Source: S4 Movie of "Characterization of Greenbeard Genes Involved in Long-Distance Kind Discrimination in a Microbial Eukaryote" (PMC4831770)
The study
The authors use wild isolates and engineered strains of the filamentous fungus Neurospora crassa to study how cells recognise one another and grow toward each other before fusing. DOC-1 is one of the proteins they examine, and they tag it with GFP to follow where it is in living cells.

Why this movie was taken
It extends the localisation work on DOC-1 from germinated spores to the hyphae of a single colony, which can also grow toward each other and fuse. Left panel: transmitted light. Right panel: the same field with DOC-1-GFP in green (spinning-disk confocal). The cells express the doc-1-gfp fusion; the exact strain and promoter are not stated for this movie. No second marker is shown. One image every 30 s; the printed clock runs from 00:00 to 47:30 min. The length of the scale bar is not given for this movie; the related figure uses 10 µm. The paper speaks of a homing and a receptive hypha, but they are not labelled in the frames.

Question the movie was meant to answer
Where is DOC-1-GFP in two neighbouring hyphae, and does its location or brightness change over time as they interact?

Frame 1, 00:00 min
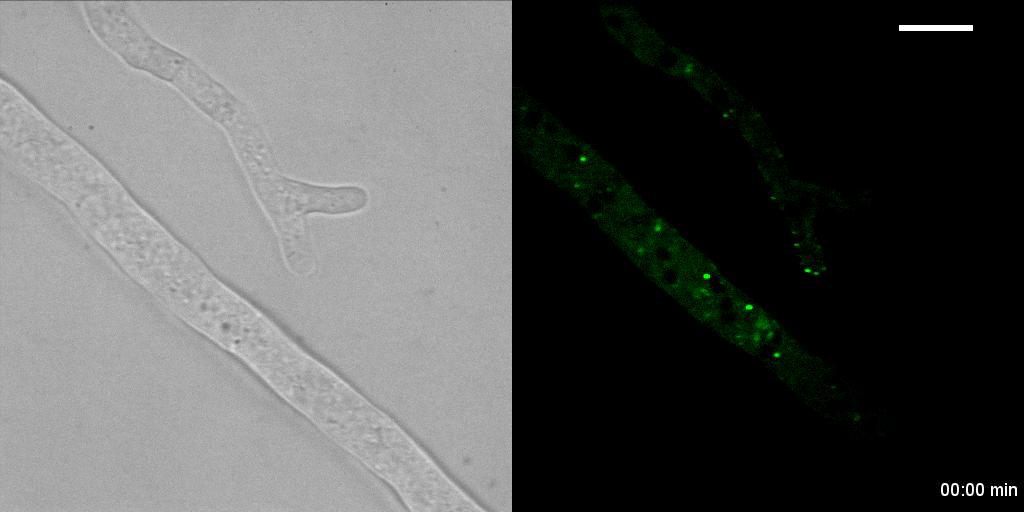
Two hyphae of one Neurospora colony lie close together without touching: a wide one that runs past, and a narrow one that forks into two short branches. Each is a tube of shared, multinucleate cytoplasm that normally extends at its tips, where vesicles deliver membrane and wall material. Within a colony, hyphae can also attract one another, redirect growth, and fuse, joining their cytoplasm into a network. In germinated spores, known work shows that partners home by alternately recruiting the MAK-2 kinase module and SO to their facing tips. The movie asks whether DOC-1 is placed, and perhaps varies over time, at such a site between hyphae.

DOC-1-GFP is already unevenly distributed. In the narrow hypha, bright puncta cluster at the tip of the branch nearest the wide hypha, while the branch pointing away is barely labelled, though it may lie partly outside the confocal plane. This is probably the homing branch, but one frame cannot separate attraction from ordinary tip growth. The wide hypha holds diffuse cytoplasmic DOC-1-GFP, scattered bright puncta and round areas that exclude it, probably nuclei or vacuoles. A loose group of blurred puncta in a brighter haze lies inside the stretch facing the tip, but no sharp line marks the cortex there, so whether a receptive site is forming, fading or absent cannot be told from one frame.

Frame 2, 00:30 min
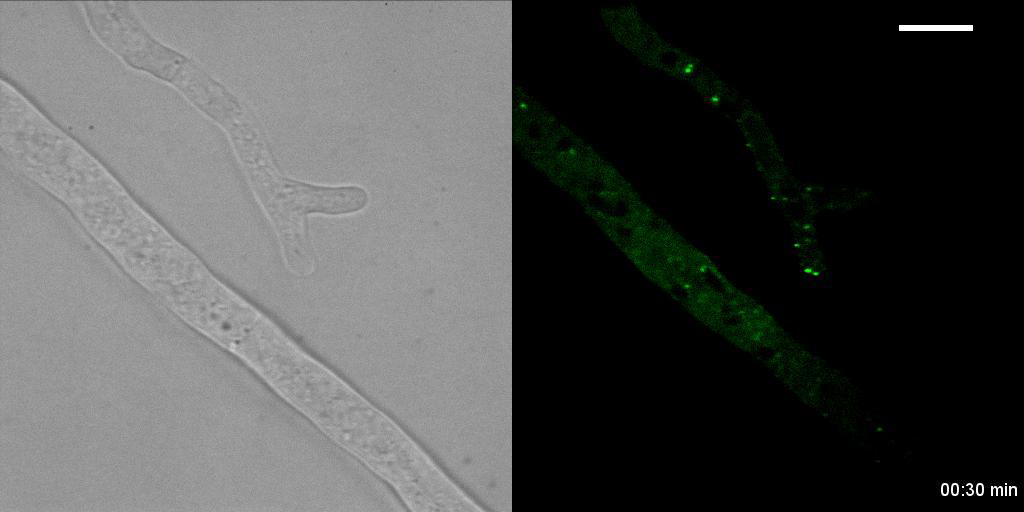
The wide hypha is losing its DOC-1-GFP clusters while the narrow tip keeps its own. Within 30 s the wide hypha's bright puncta become fewer and dimmer, the hazy group facing the tip fades, and its diffuse DOC-1-GFP rises somewhat. This probably means that clusters are dissolving into a soluble pool, although some puncta may have moved with the cytoplasm or left the focal plane. The round areas without DOC-1 have shifted and some look elongated, so organelles are moving, probably by cytoplasmic streaming or motor transport.

In the narrow hypha's nearer branch, by contrast, the two brightest tip puncta and one on its flank keep their positions, while a weaker third at the tip fades. Such stability suggests that DOC-1 is tethered to the cell cortex there, probably at the plasma membrane, though no membrane marker confirms this. Because one hypha loses clusters as the other holds them, a general focus change explains the difference poorly. Neither hypha visibly extends or bends, and the wide one has no stable patch opposite the tip.

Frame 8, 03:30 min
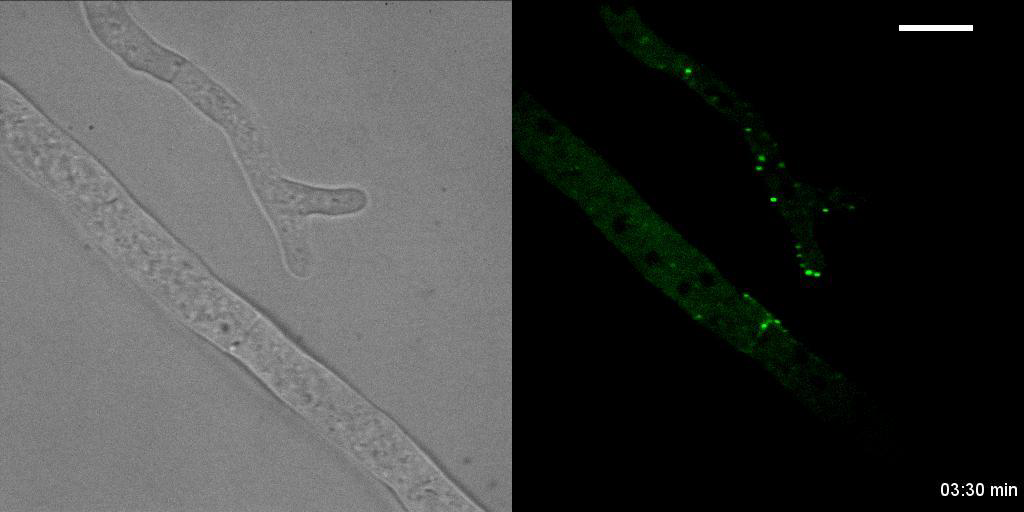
The wide hypha first finishes losing its clusters, then begins concentrating DOC-1 directly opposite the narrow hypha's tip. Away from that site almost no puncta remain from 01:00 to 02:30 and DOC-1-GFP is evenly soluble, while the narrow tip stays loaded, so the two hyphae are already in different states. A faint transverse DOC-1-GFP line appears opposite the tip by 01:00. Its end nearer the tip brightens from about 02:30, and by 03:30 several puncta dot the adjacent facing cortex, with only a weak one on the far flank. The line probably marks a septum, since transmitted light hints at a cross-wall there, but whether it is new or already present is unclear. The side bias suggests recruitment by a signal from the tip, making this a candidate receptive site. DOC-1 associated with the septum alone remains possible.

The tip pair stays put throughout, strengthening the case for tethering, and puncta now line the flank behind it, yet the tip does not measurably advance. DOC-1 therefore accumulates opposite the tip before contact. The branch pointing away also gains bright puncta from 02:30, so it is less devoid of DOC-1 than it first appeared, but it holds no stable tip cluster.

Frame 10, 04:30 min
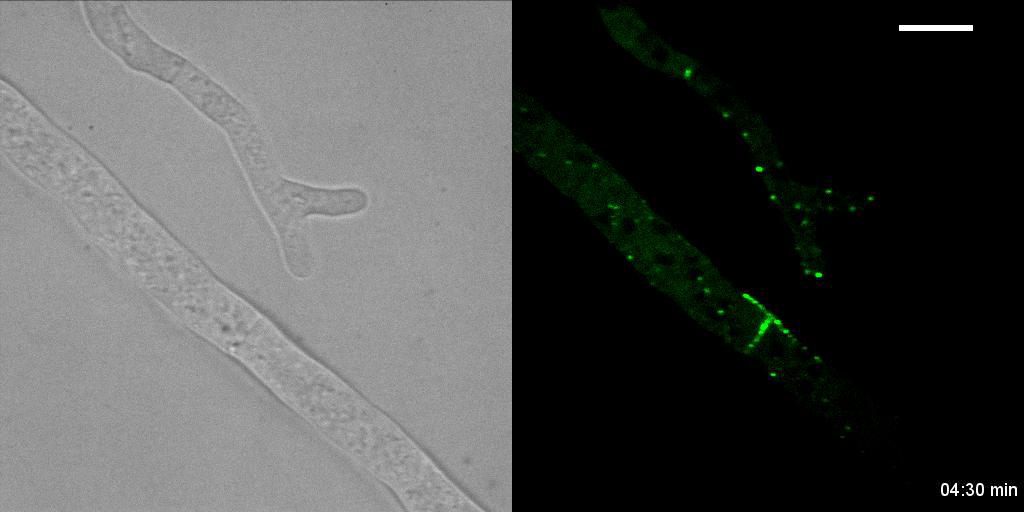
The wide hypha is rapidly building its DOC-1 patch opposite the tip. Separate puncta on the facing cortex fill into a nearly continuous line by 04:30, with a dotted row continuing past the probable septum, while the septal signal brightens and reaches deeper across the hypha. The far cortex shows only scattered puncta, so septal association alone now explains the pattern poorly, and a receptive site recruiting DOC-1 from the cytoplasm is more likely. Line and puncta could mean that clusters accumulate and merge at the membrane.

The narrow hypha's tip does the opposite: both tip puncta are still bright at 04:00, but by 04:30 one has dimmed and the flank row has mostly faded. DOC-1 tethering there is therefore reversible, if the loss is real. Partners that alternate, as MAK-2 and SO do in germinated spores, could produce this, but one swing does not show oscillation. A focus shift may contribute, since puncta also appear throughout the wide hypha at 04:30. The tip still has not advanced.

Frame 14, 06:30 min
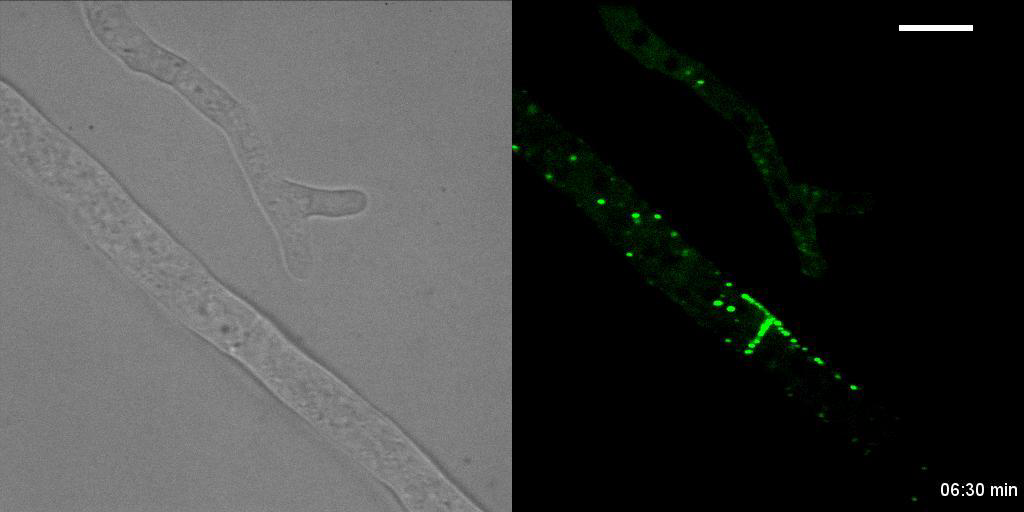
The two hyphae are now in opposite states. The narrow hypha releases DOC-1 from its tip: both tip puncta are bright at 05:00, only a weaker one is left at 05:30, and none from 06:00, when diffuse DOC-1-GFP fills the tip. The dimming I noted at 04:30 was therefore brief, and the real loss came a minute later. Because the tip cytoplasm remains visible, a focus shift explains this poorly. Puncta also fade along most of the hypha and in its other branch, so the clusters probably disassemble hypha-wide.

The wide hypha does the reverse. Its facing patch strengthens and extends as a row of puncta beyond the septum, septal DOC-1 now reaches nearly to the far side, and large bright puncta multiply in the cytoplasm while the diffuse signal dims. Clusters probably assemble from this soluble pool, though bleaching could contribute to the dimming. This fits opposite phases of an alternating exchange, but a return swing is still needed. The tip has not advanced.

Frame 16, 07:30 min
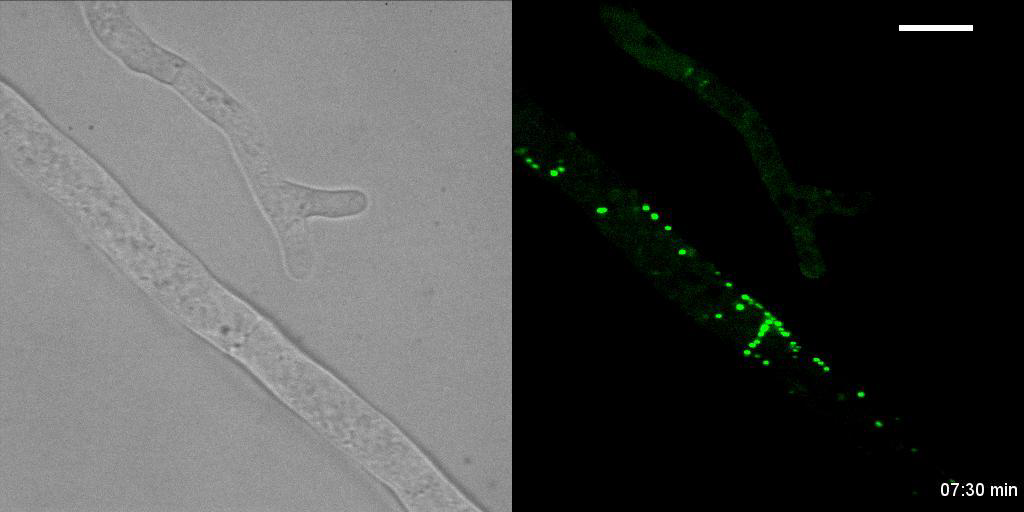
The wide hypha has passed from building its DOC-1 patch to holding or remodelling it. The nearly continuous line on the facing cortex breaks up by 07:30 into separate puncta, most clearly on the side before the septum, and the septal signal becomes more beaded. The patch keeps its place and extent, so DOC-1 remains tethered there, but probably as discrete clusters that can rearrange. This weakens my suggestion that they merge lastingly. A cross-wall is now clearer in transmitted light, supporting the septum reading.

Bright puncta away from the patch change position between images, so they are probably mobile. By 07:30 several line the facing flank farther back, though others remain elsewhere, so delivery to the patch is not shown.

The narrow hypha stays in its released state: DOC-1 is almost entirely diffuse, with only a faint rim at the tip. No return swing has begun, and the tip has not clearly advanced.

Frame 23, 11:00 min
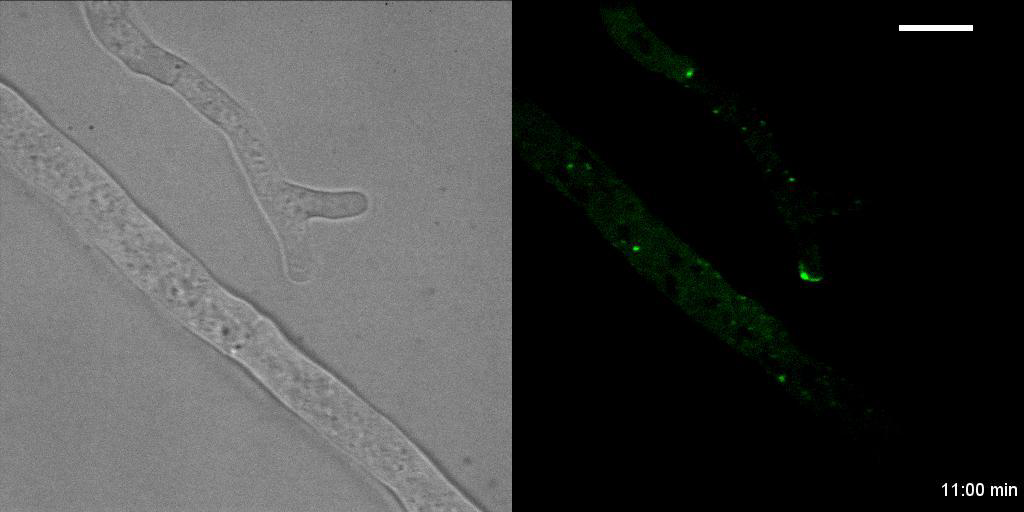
The two hyphae have now swapped states, giving the return swing that was missing. The wide hypha holds its patch through 08:30, but by 10:00 the cortical and septal arrays have broken down, leaving a diffuse haze with scattered puncta. By 11:00 even the distant puncta are nearly gone and soluble DOC-1-GFP fills the cytoplasm around organelles that exclude it. Clusters probably disassemble into this pool, so bleaching alone cannot explain its earlier dimming. The cross-wall persists without DOC-1, so septal DOC-1 is part of the switching rather than a fixed septum marker.

The narrow hypha recruits DOC-1 back to its tip, from a small spot at 09:00 to a cortical crescent by 10:00, brightest on the side nearest the wide hypha. Puncta return along its flank as its diffuse signal falls. A focus shift at 09:00 blurs the exact handover, but not the later states. This strongly supports antiphase alternation, as for MAK-2 and SO, though more cycles are needed.

The wide hypha also starts to grow sideways. Its facing wall bulges slightly on both sides of the cross-wall by about 09:30, exactly where the patch had been, so the loaded site probably prepared local outgrowth. The narrow tip has advanced slightly at most.

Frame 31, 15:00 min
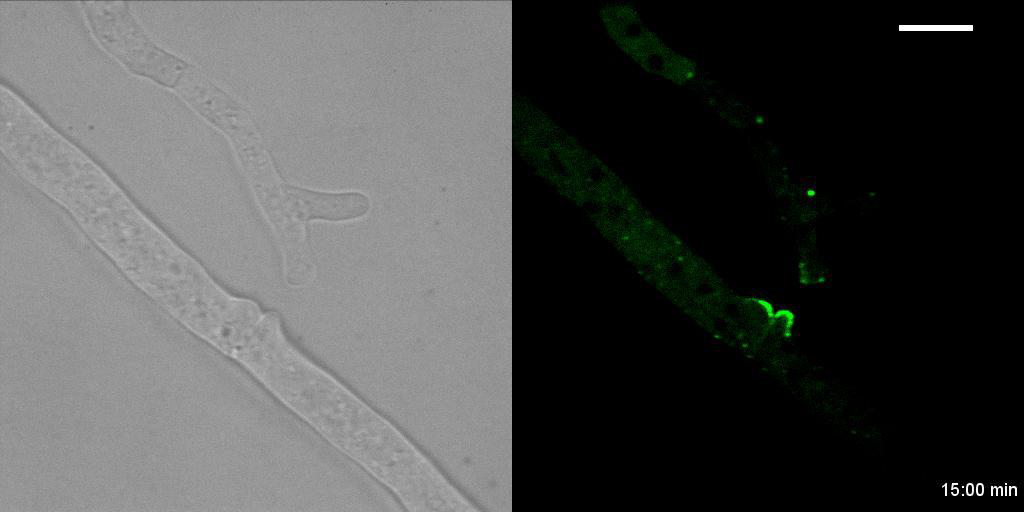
The wide hypha has begun its second round of DOC-1 recruitment, and its receptive site is now growing toward the narrow tip. The slight bulge already present at 11:00 becomes two short protrusions with a notch between them, one on each side of the cross-wall, so both compartments are probably responding to the same nearby signal. DOC-1 stays diffuse until about 12:30, appears as a faint rim by 13:00 and outlines both lobes by 13:30. By 14:30 it forms bright, nearly continuous cortical arcs. This time the septum itself carries little DOC-1, so the lobe membranes are probably its main target.

The narrow tip's crescent breaks into puncta by 12:30, persists to 14:30 and dims clearly by 15:00, while some puncta remain farther back. The handover therefore overlaps rather than switching abruptly. Recruitment in the wide hypha recurs after about 10 minutes, strengthening the case for oscillation; MAK-2 and SO alternate on a similar timescale in germinated spores. The narrow tip has barely advanced, so most of the visible outgrowth comes from the wide hypha.

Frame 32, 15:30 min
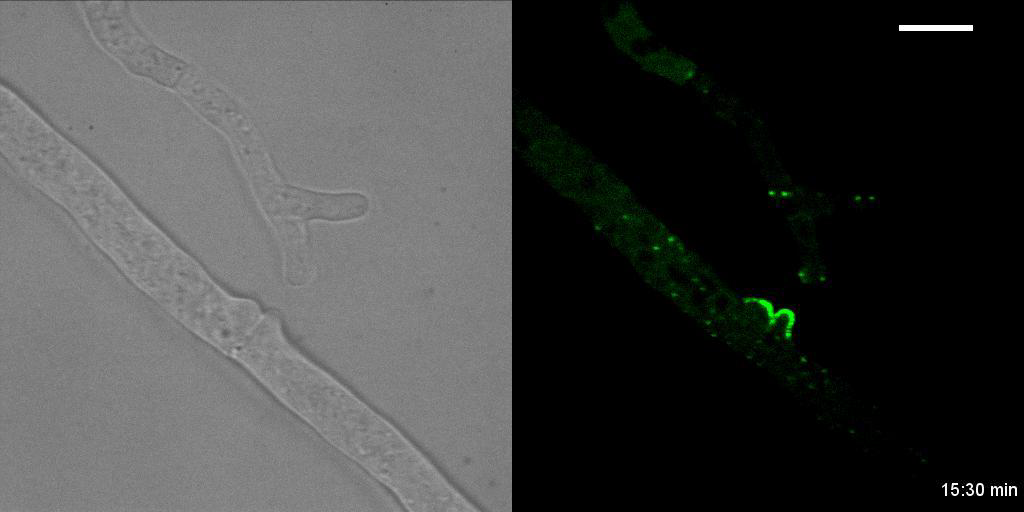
The wide hypha is still loading DOC-1 onto its receptive site. The bright cortical arcs keep their place over both lobes and now reach farther down their outer flanks: the faint rim behind the lobe before the cross-wall becomes a bright line, and the other arc lengthens with a beaded end. Puncta also multiply in both compartments, as they did in the first round, so clusters probably assemble throughout the cytoplasm while the largest share is captured at the lobes. Only a short stub of signal enters the septum.

The narrow tip is partway through release. The remaining line of DOC-1 around its apex and near flank shrinks to two puncta, one on each side, with the front almost bare. Release is not yet hypha-wide: the bright punctum at the fork is gone from its place, but pairs of puncta now lie beside the fork and in the branch pointing away, so these are probably mobile. Neither the tip nor the lobes measurably advance in these 30 s.

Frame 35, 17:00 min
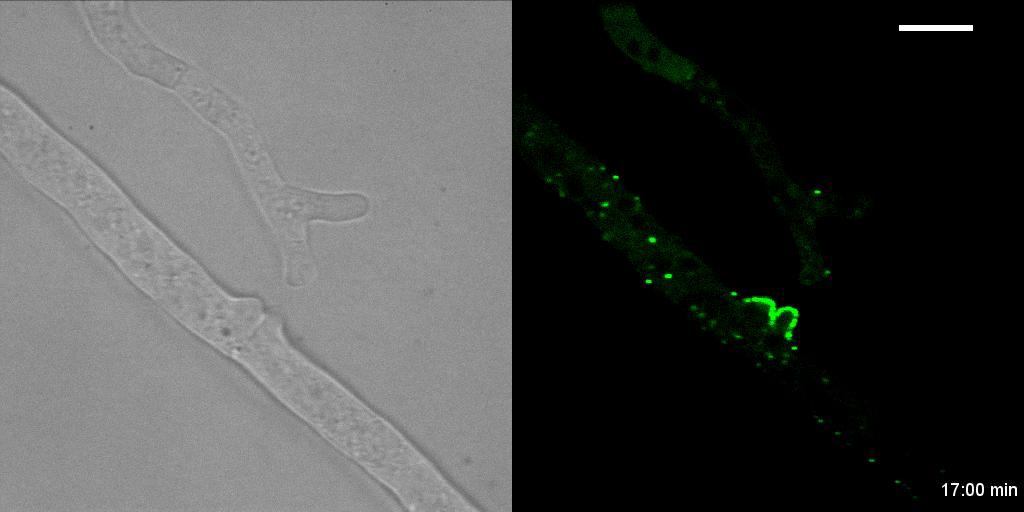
The narrow tip has nearly finished its second release of DOC-1, while the wide hypha keeps its receptive site loaded. The tip's release is uneven: a short row of puncta lines its front again at 16:00, but the front is bare by 16:30, leaving one weak punctum on the flank by 17:00 amid diffuse DOC-1-GFP. A bright punctum remains near the fork, so clusters have not yet disassembled throughout this hypha. These opposite states resemble those around 06:30, further supporting recurring antiphase alternation.

In the wide hypha, the arcs persist but become more beaded, especially on the outer flank of the lobe beyond the septum. One punctum just past each end of the arcs holds its place from 16:00 onward, so the tethering zone probably extends there as separate clusters. Bright puncta elsewhere change places between images, with no visible net flow toward the lobes. The lobe beyond the septum may have expanded very slightly; the narrow tip has not measurably advanced.

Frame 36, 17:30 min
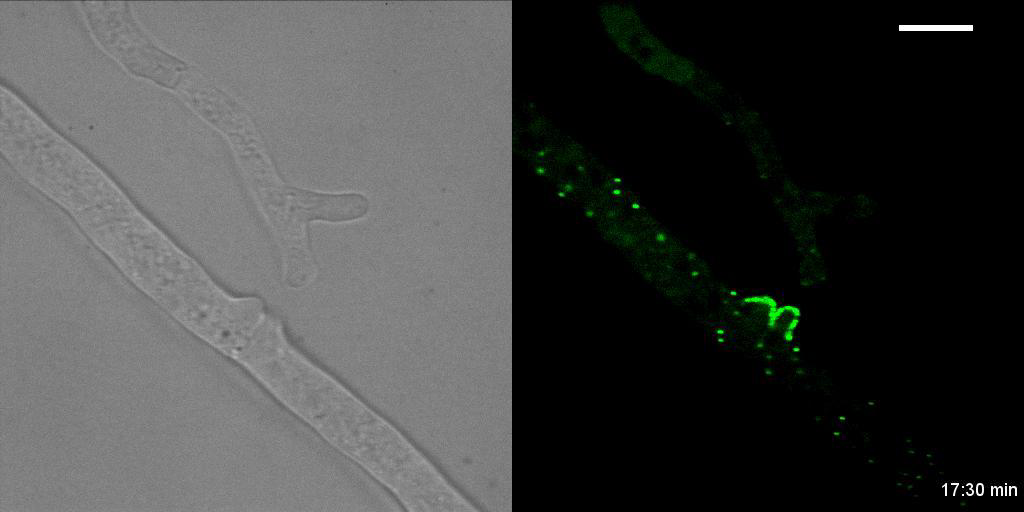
The narrow hypha has now completed its second release of DOC-1. The last distinct flank punctum at its tip and the bright one near the fork are both gone from their places, leaving diffuse DOC-1-GFP with only very faint spots. Because the release again extends beyond the tip, a hypha-wide switch from clustered to soluble DOC-1 remains the likeliest explanation, although a single lost punctum could also have moved out of focus.

The wide hypha is holding its receptive site rather than visibly adding to it. Both arcs and the punctum past each end keep their places, while small gaps shift: the arc before the septum looks more continuous, and a break opens on the outer flank of the other lobe. Tethered clusters probably rearrange locally within a stable zone. Puncta elsewhere are redistributed in both compartments, still without visible net movement toward the lobes. Neither the lobes nor the narrow tip measurably advance.

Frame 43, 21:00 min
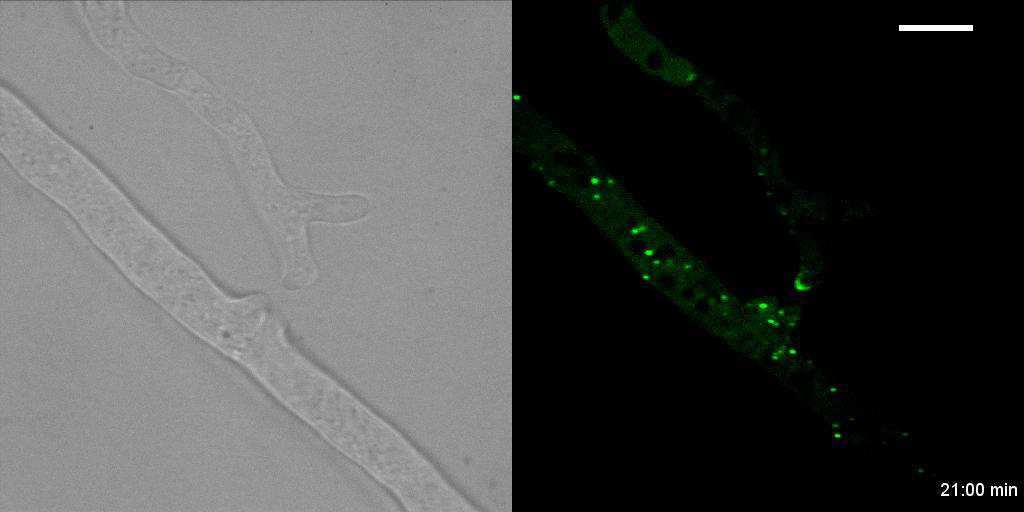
The two hyphae are swapping states again, completing a second alternation. The wide hypha starts releasing DOC-1 before the narrow tip visibly recruits it: the arcs over its lobes hold through 18:30, break into beads at 19:00, and by 20:00 are a loose group of puncta, which thins by 21:00 as diffuse DOC-1-GFP rises. The patch therefore seems to fragment into clusters that then dissolve, although some could also drift away. Bright puncta remain elsewhere, so release is not yet hypha-wide.

The narrow tip stays mostly diffuse through 19:00, shows a faint rim at 20:00, and has a bright crescent on its side nearest the lobes by 21:00, while small puncta return behind it. Crescent and arc breakdown recur about 10 minutes after their first appearance, so sustained antiphase oscillation is now well supported; what couples the hyphae is not visible.

Outgrowth continues, mainly from the wide hypha: its lobes lengthen by about a tenth of the hypha's width in these 3.5 min and narrow the gap, whereas the narrow tip advances little. Slow local growth therefore accompanies the exchange, although each 30 s step is too short to show it.

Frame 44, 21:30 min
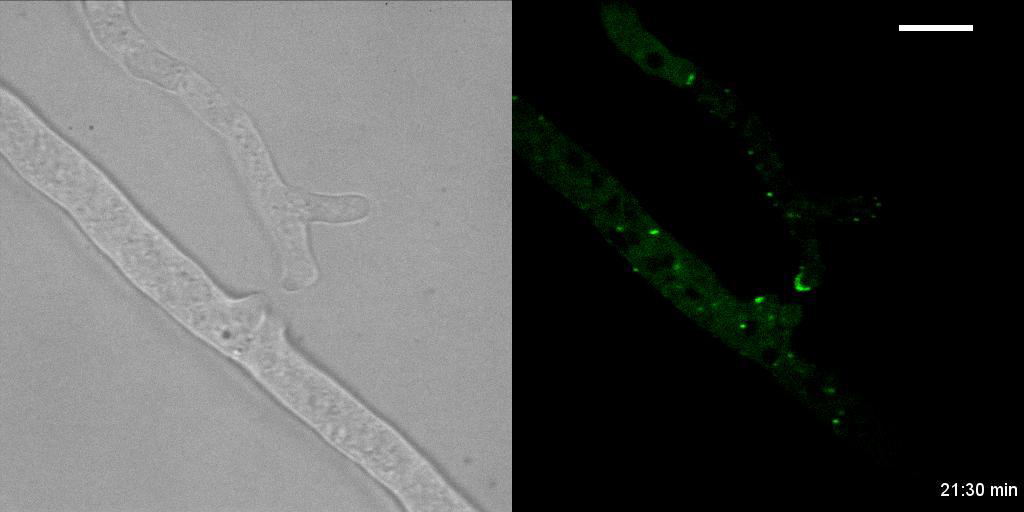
The wide hypha's release has now spread well beyond its lobes. Within 30 s, DOC-1 puncta become fewer and dimmer in both compartments, including far from the receptive site, while diffuse DOC-1-GFP rises and fills both lobes. Rising soluble signal as puncta vanish favours dissolution of the clusters over drift out of focus or bleaching. A few bright puncta remain, including one at the edge of the lobe before the septum, so release is not complete.

The narrow hypha is still loading: its tip crescent keeps its place and lengthens up the flank nearest the wide hypha, and puncta multiply behind it and in the branch pointing away. Farther back, its cytoplasm stays bright and diffuse behind a sharp boundary that itself gains puncta. This may be a septum, so the cluster switch I called hypha-wide could be limited to the front part, though a focus difference is possible. Neither partner measurably grows.

